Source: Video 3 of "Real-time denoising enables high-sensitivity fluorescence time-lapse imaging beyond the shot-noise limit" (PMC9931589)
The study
The authors develop DeepCAD-RT, a self-supervised neural network trained directly on noisy recordings, and test it on two-photon time-lapse data from several animals and fluorescent labels.

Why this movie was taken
It is the larval zebrafish test. Larvae (Tg(HuC:GCaMP6s), 4-6 days old) express a nuclear-localized calcium sensor in neurons (shown in green-yellow, brighter when calcium rises). They are held in agarose, dorsal side up, without anaesthesia or paralysis; activity is spontaneous. The text links this movie to single-plane imaging of optic tectum neurons. After a title card come three panels of the same field: left, raw low-photon data; middle, the raw data after DeepCAD-RT; right, a simultaneous recording with about ten times more photons, used as reference. Below each are magnified views of the two boxed regions. Each frame integrates 66 ms, according to the matching figure; a clock in seconds is printed. Scale bars 20 µm (full field) and 5 µm (magnified).

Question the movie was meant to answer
How do the neurons and their calcium signals look in the raw, processed and reference recordings, and how do the three compare over time?

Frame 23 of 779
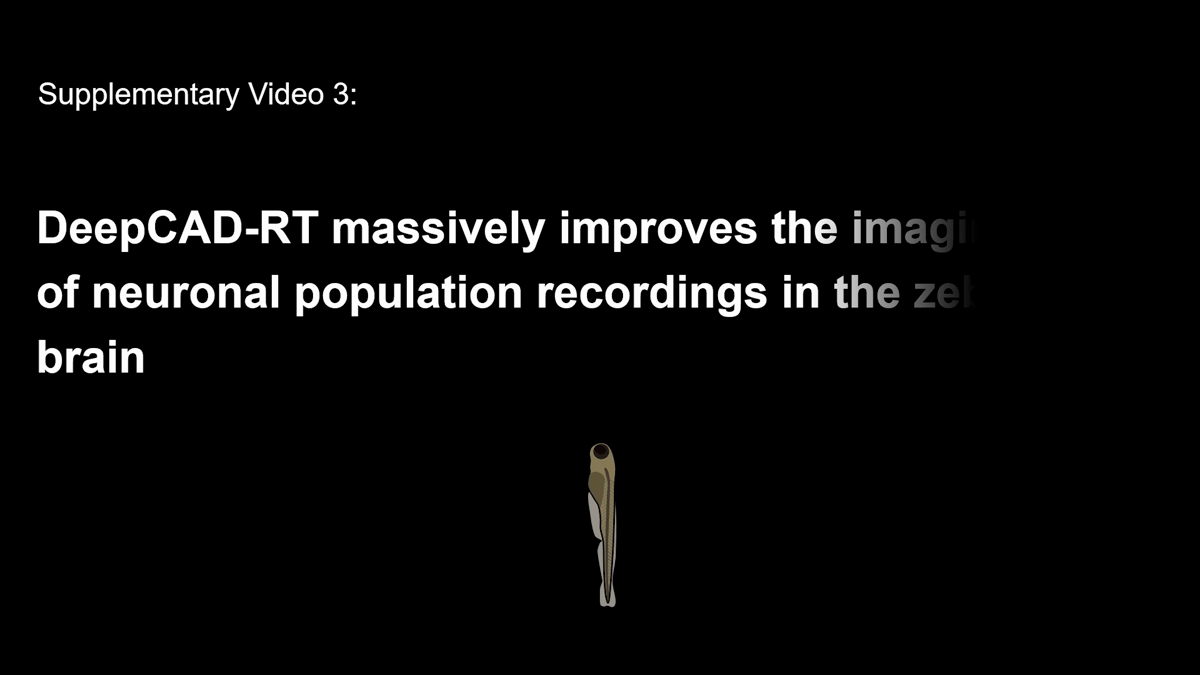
The system is a population of neurons in the brain of a 4-6-day-old zebrafish larva, probably in the optic tectum, the midbrain centre that receives retinal input and helps turn it into orienting and prey-capture movements. In the larval tectum, cell bodies pack tightly around a neuropil where axons and dendrites meet, and groups of neurons are known to fire together even without a stimulus. The HuC promoter drives GCaMP6s in most differentiated neurons. When a neuron spikes, voltage-gated channels admit calcium, some of it reaches the nucleus, and calcium-bound calmodulin within the sensor makes it fluoresce more. Nuclear localization separates crowded neighbours and leaves neuropil dark, but nuclear signals rise and decay more slowly than cytoplasmic ones, over seconds, so they report bursts better than single spikes.

The larva is awake and unparalysed, so the activity is spontaneous and twitches could shift the tissue. The experiment asks whether single nuclei and their transients, buried in photon noise at 66 ms per frame, can be recovered faithfully against a tenfold brighter simultaneous reference.

No neuron is visible yet: this frame holds only the title and a drawing of a larva, so the brain's starting activity remains unknown.

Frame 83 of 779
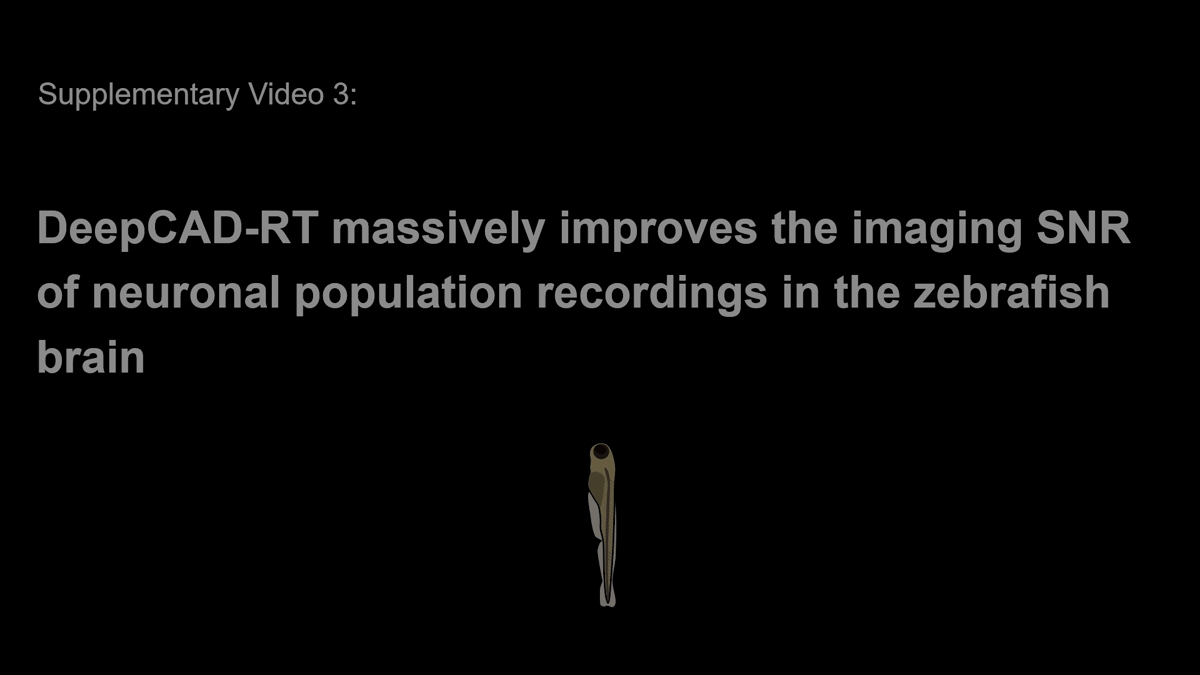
The larva's neurons are still unseen: the title has only completed and begun to fade, and the fish is a drawing, so this interval carries no information about nuclear calcium, firing or movement in the living brain. The dimming belongs to the title card and does not report any fall in GCaMP6s signal.

The completed title claims a better signal-to-noise ratio for population recordings, which matters biologically because a resting neuron's nucleus, with little calcium bound to its GCaMP6s, gives few photons in 66 ms. In such data, chance photon fluctuations can hide a weak transient or mimic one. When the recording opens, a real calcium rise should fill a whole nucleus, persist over many frames and appear in the simultaneous high-photon reference as well. The title states the authors' conclusion; nothing shown so far tests it.

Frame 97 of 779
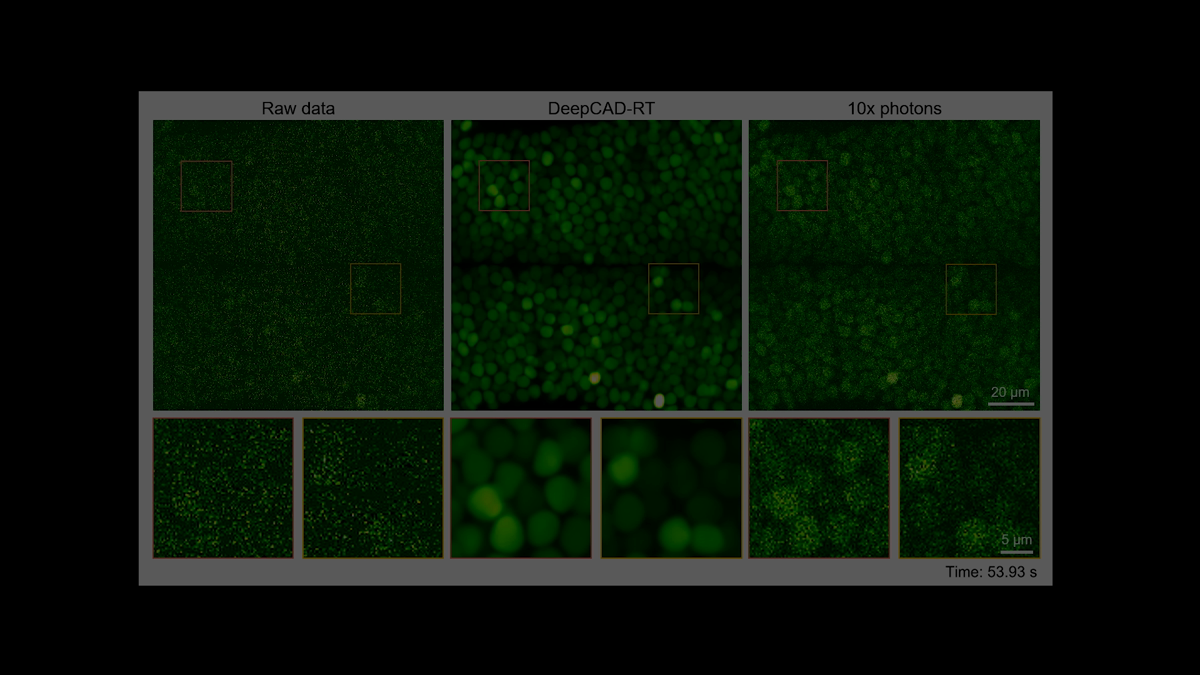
The neurons come into view at 53.93 s as two fields of tightly packed nuclei, each about 5 µm across, separated by a narrow strip with almost none. That strip is probably the brain midline, since tectal neuropil would be wider, but one plane cannot settle it.

Nuclear GCaMP6s differs strongly between neighbours. A few nuclei stand out, including two near the field's lower edge and an adjacent pair in the first boxed region, while most glow weakly. The same bright nuclei appear in the tenfold-photon reference and, faintly, as photon clusters in the raw data, so they are real cells. The raw data hide most dim nuclei, which the processed panel draws as smooth discs.

Bright nuclei may hold raised calcium after recent firing, or simply more sensor; a single time point cannot separate these. The overall dimness is the video fading in, not low activity.

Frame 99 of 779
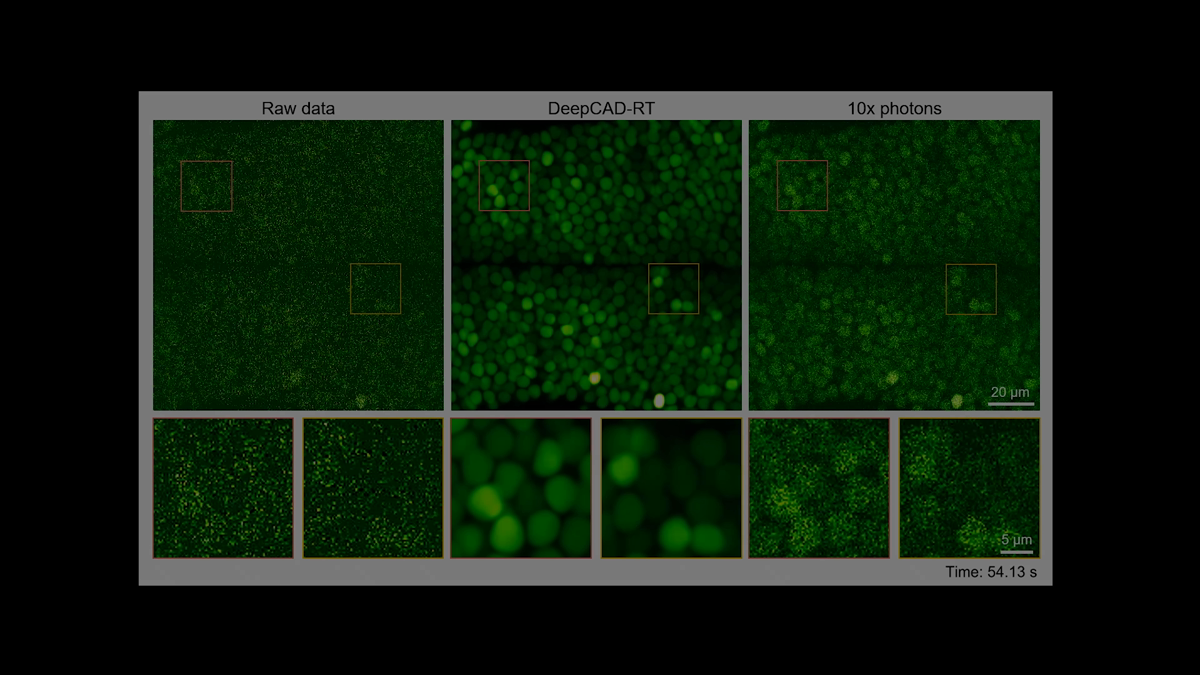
The neurons hold steady over these 0.2 s: the same nuclei stay brightest in the processed and high-photon panels, including the adjacent pair in the first boxed region and the two near the lower edge, and none visibly switches on or off. That fits nuclear GCaMP6s, whose signal takes seconds to decay, so even a neuron that had just fired would hardly dim in this time. Persistence therefore still cannot separate recent firing from high sensor content. The nuclei also keep their positions, so the unparalysed larva made no visible twitch.

In the raw magnified views the individual bright specks rearrange completely, while a loose cluster remains near the bright pair. The specks are thus mostly chance photon arrivals, and the cluster reflects real nuclei. The overall brightening is shared by the blank border, so it is the fade-in and not a calcium rise.

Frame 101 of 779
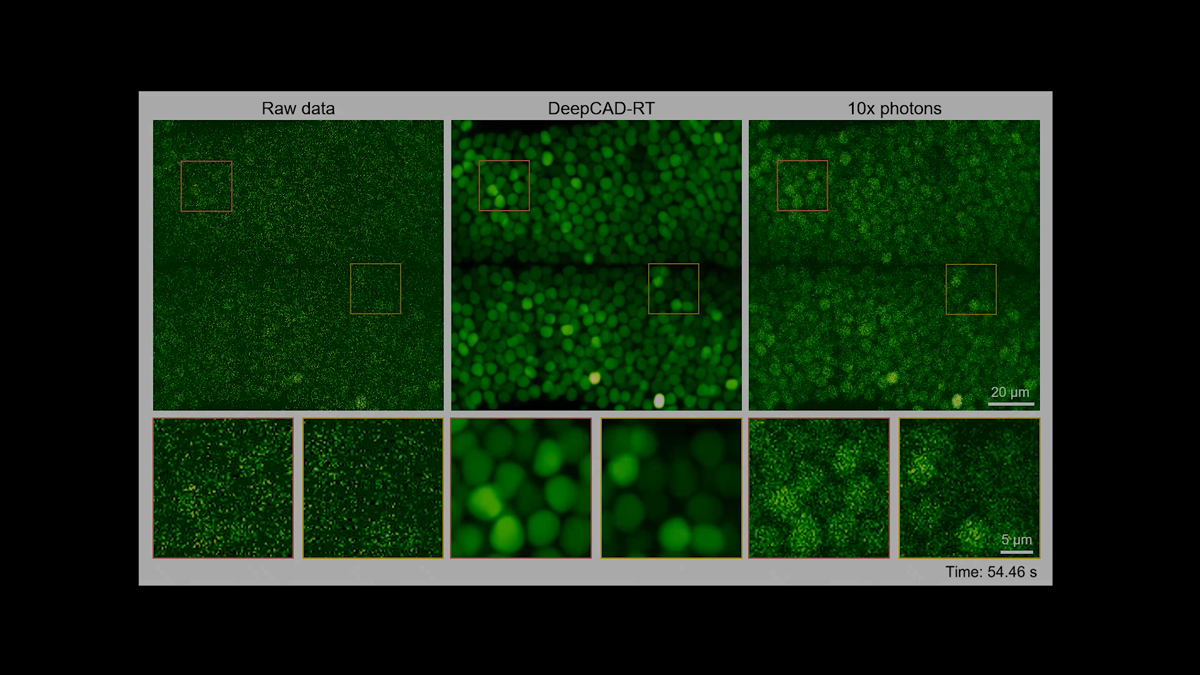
The neurons show no resolvable change in nuclear calcium over this further 0.33 s. The adjacent pair in the first boxed region, the nucleus at the upper left of the second and the two brightest cells near the lower edge keep their rank over dimmer neighbours, and no group of cells lights up together. GCaMP6s can begin to brighten within a few hundred milliseconds of a strong burst, so no large burst is evident here, but single spikes could easily pass unseen in nuclei. Positions also hold, so there is again no sign of a twitch.

The steadiness of the processed nuclei is weak evidence by itself, because DeepCAD-RT draws on neighbouring time points. The high-photon reference supports it better: its nuclei stay in place while their internal grain changes, as expected of photon noise rather than shifting calcium within a nucleus. The shared brightening is still the fade-in.

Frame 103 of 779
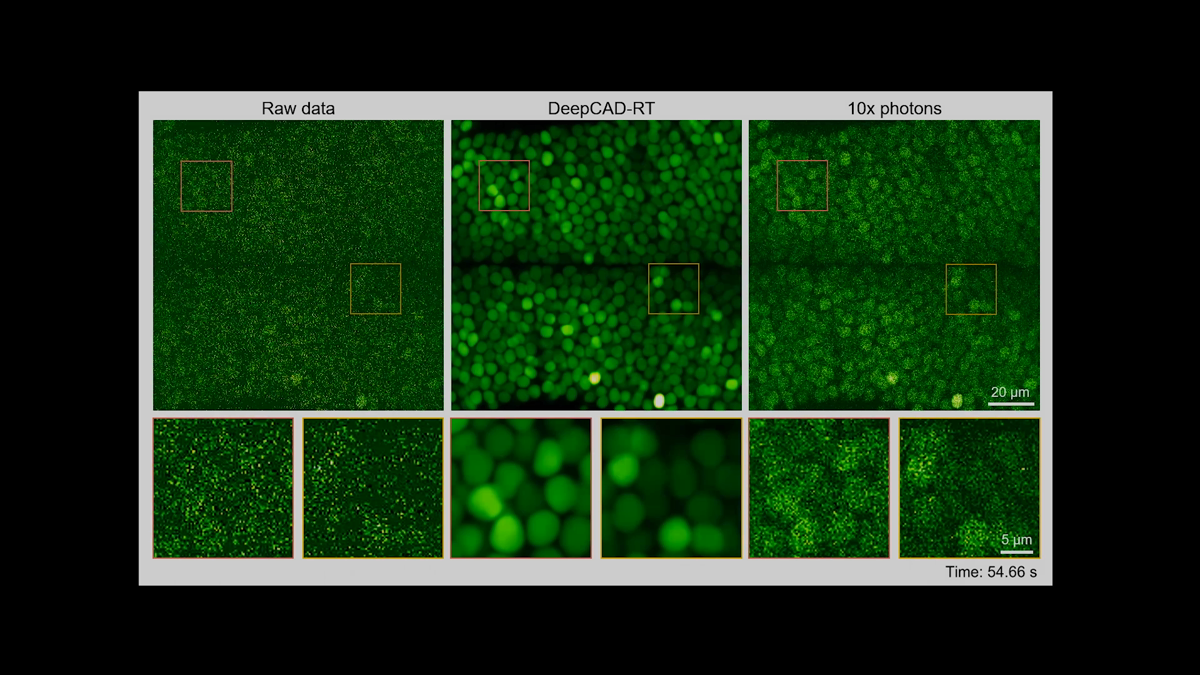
The neurons show no new burst in this 0.2 s, but the 0.73 s seen so far holds the first hint of calcium falling. In the first boxed region, the upper nucleus of the adjacent pair has slipped by about a tenth against other nuclei in the processed panel, and it stands out less in the reference, while its lower partner stays level. Its neuron may be clearing calcium from a burst that ended before the recording began.

One exposure still says little about a neuron. The upper nucleus drops more sharply in this single reference exposure than nuclear GCaMP6s should allow, and the raw photon cluster is looser too, so chance photon variation probably sits on top of any real decline. By contrast, the two brightest nuclei near the lower edge remain recognizable even in the raw panel. Nuclei keep their places, so the larva still makes no visible twitch, and the overall brightening is still the fade-in.

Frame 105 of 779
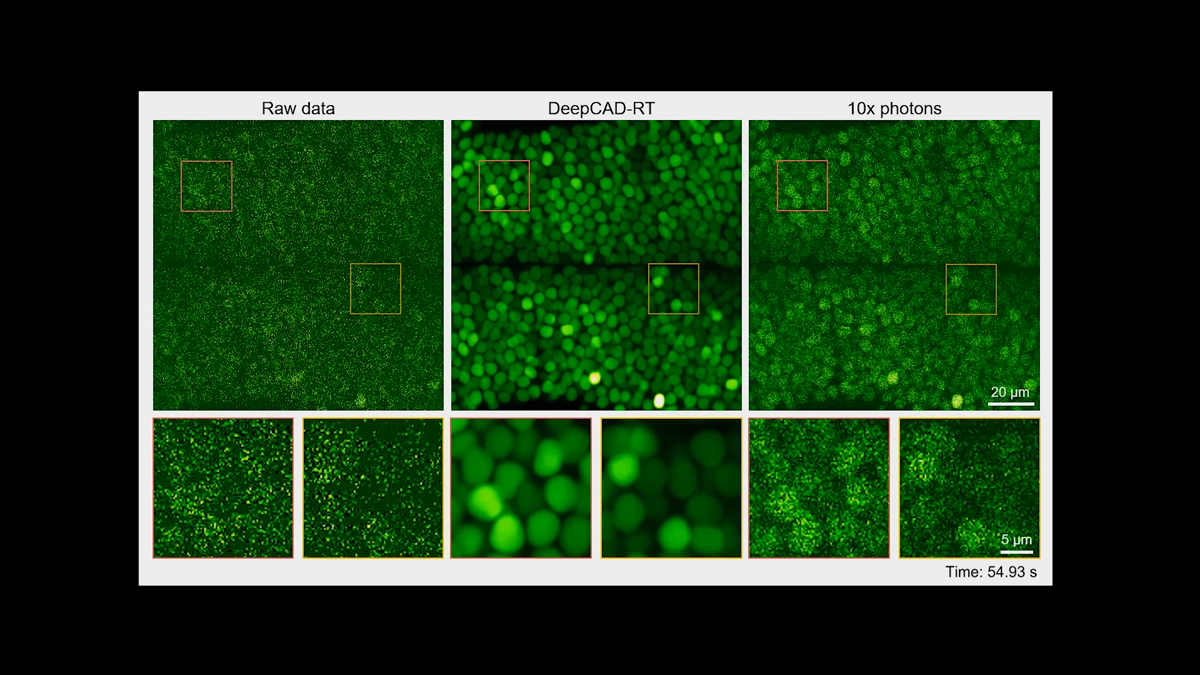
A few neurons are quietly losing nuclear calcium as the recording completes its first second. In the second boxed region, the lower nucleus and the dimmer nucleus touching it have both sunk by roughly 15-25% against the rest of the field, in the processed panel and in the reference. That gradual, shared loss fits sensor releasing calcium after earlier bursts, and it cannot be the fade-in, which brightens everything alike.

The upper nucleus of the pair in the first region is distinct again in the reference after its dip, although not as bright as at the start. The fast loss and recovery was therefore mostly chance photon variation, riding on a slower real decline. The upper-left nucleus of the second region stays bright in the reference, and raw photons are denser around it, so this cell's lead does not depend on processing. One second without a rising transient or a twitch is too short to call the population silent.

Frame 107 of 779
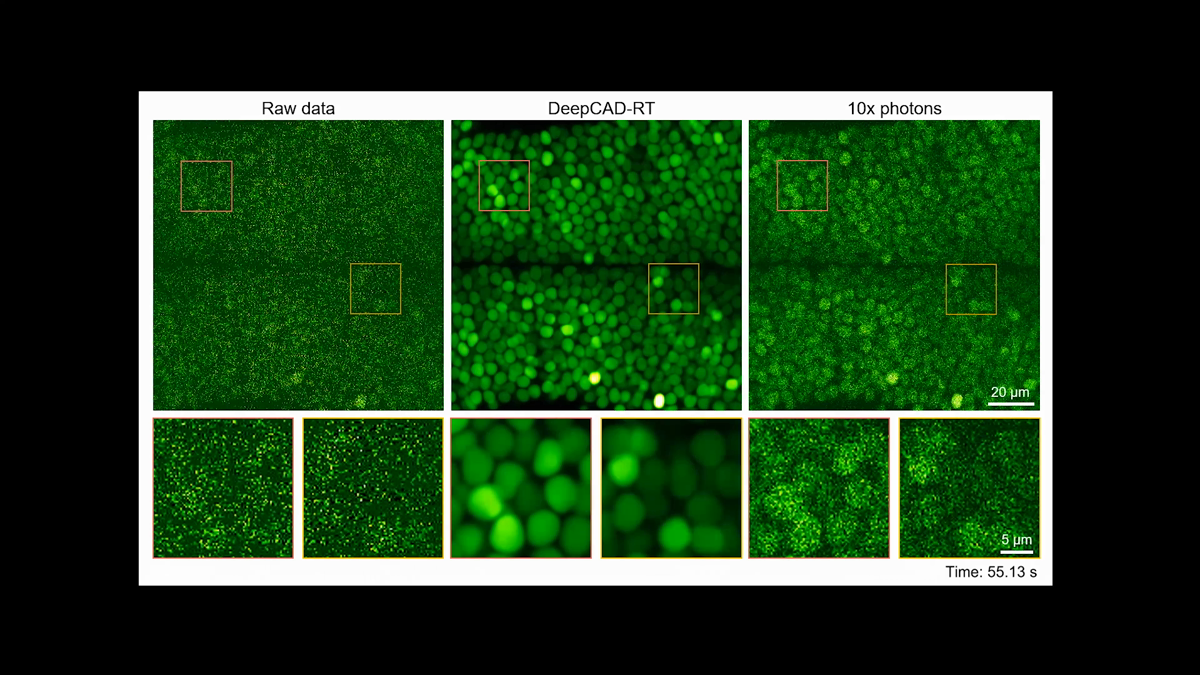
The neurons start no new burst in this 0.2 s, but the slow loss of nuclear calcium in the second boxed region continues. Its lower nucleus has now given up about a quarter of its lead since 53.93 s, in the processed panel and the reference, and the touching nucleus has sunk to the level of ordinary neighbours. The upper nucleus of the first region's pair is also lower than at the start, while its lower partner and most other bright nuclei are steady. These neurons had probably fired just before the recording opened and are now clearing calcium.

Raw exposures cannot show this. The upper-left nucleus of the second region, denser a moment ago, has almost dissolved into scattered specks although the reference still shows it clearly; too few photons arrived to outline it. The blank border is now almost white, so the fade-in is nearly over, and brightening confined to particular nuclei can be read more directly as calcium entry after firing. There is still no sign of a twitch.

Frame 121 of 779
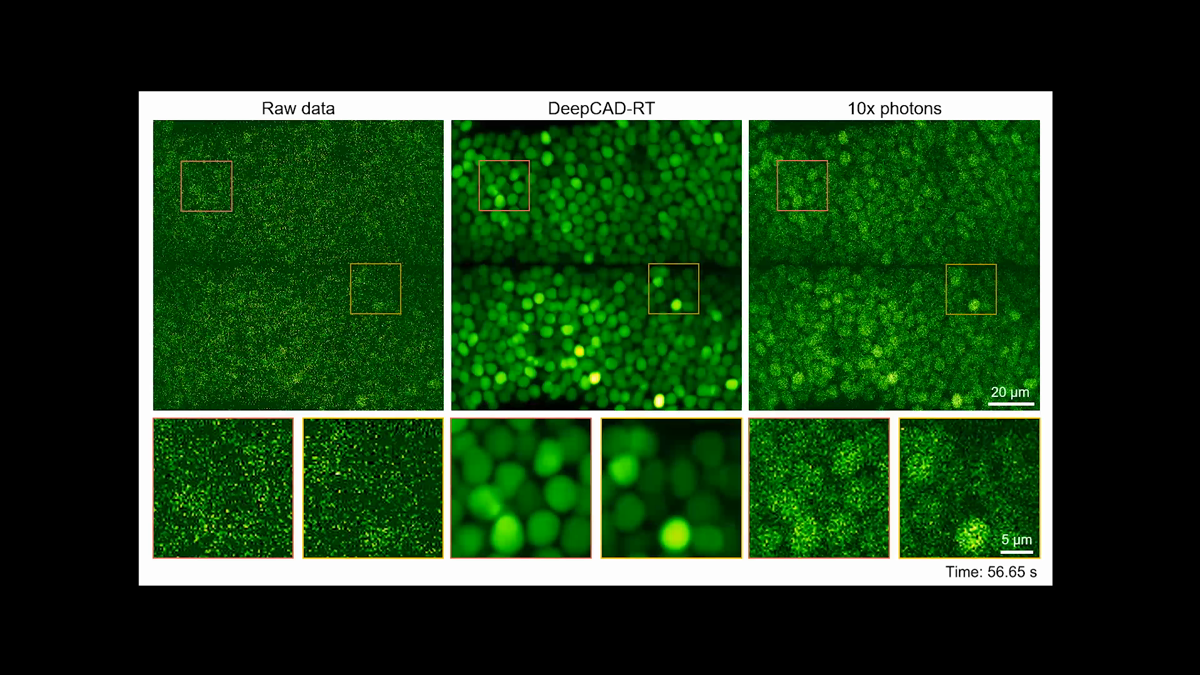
A large group of neurons in the half that holds the second boxed region fires together, the first clear population event here. Between about 56.4 and 56.65 s, some 25 of roughly 200 nuclei in that half brighten by more than a fifth in the reference, among them the lower nucleus of the second boxed region and one deeper nucleus that doubles. They rise within about 0.2 s of one another, so no leader can be named. Bursts probably admitted calcium that reached these nuclei within a few hundred milliseconds. Spontaneous tectal assemblies of topographically grouped cells are known from other larvae [PMC6021757], through recurrent connections or shared input.

The other half does not join, but it is not silent: just before, from 55.5 to 56.4 s, one neuron near its outer edge and another about 35 µm away at the border of the field flash together and fade. Two cells and one sequence cannot show that they trigger the larger event. Nuclei hold position, so a twitch explains neither. The upper nucleus of the first region's pair keeps fading, so part of its brightness was probably calcium left from earlier firing.

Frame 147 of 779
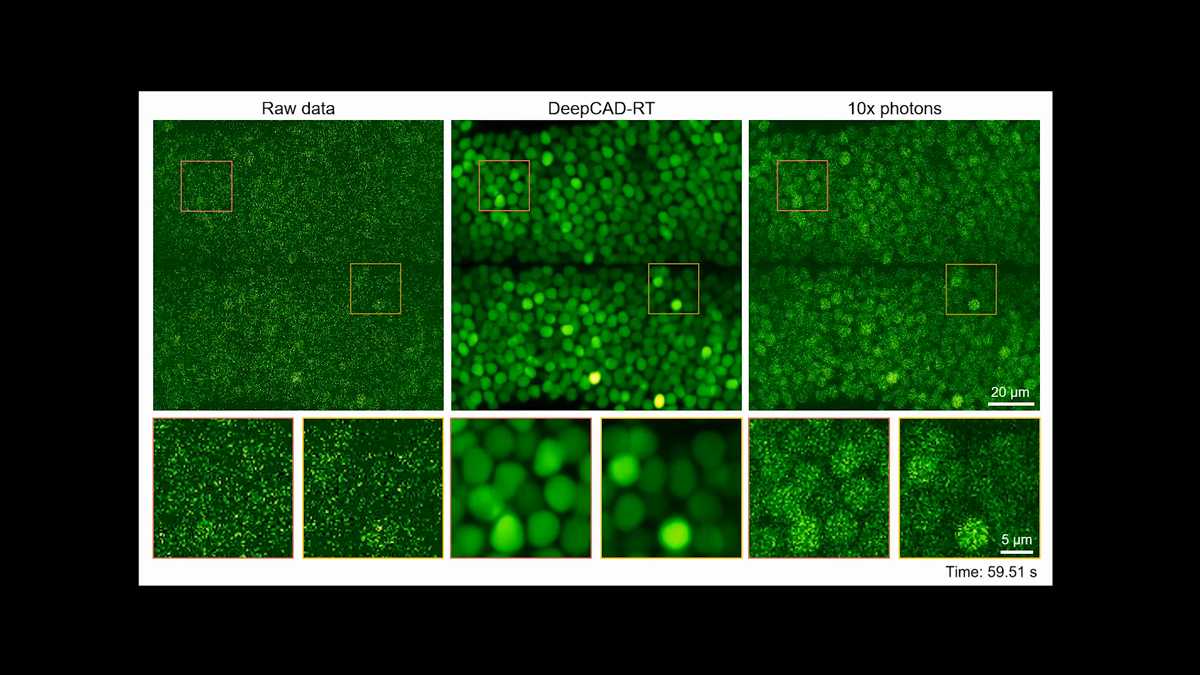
The unilateral assembly reaches its full size and then winds down. Near 57.1 s about 31 nuclei across one half are raised by more than a fifth in the reference, and none in the other half, so whatever recruits these neurons stays on one side. The lower nucleus of the second boxed region and the brightest deeper nucleus peak then, with a raw photon cluster at the boxed cell, and each loses half its rise within about 0.9-1.3 s. That is how fast calcium leaves these nuclei once firing stops. The boxed nucleus then lingers above its starting level at 59.51 s, which suggests some continued firing.

Other members peak later. A nucleus between the cluster and the probable midline starts with the group but is brightest near 57.9 s, as are two more close to the midline. Another, farther along the half, brightens separately from about 58.8 s. Activity is therefore staggered, though whether it is passed between cells or merely coincides is unclear. The two brightest cells near the lower edge keep their lead throughout, suggesting abundant sensor or sustained calcium.

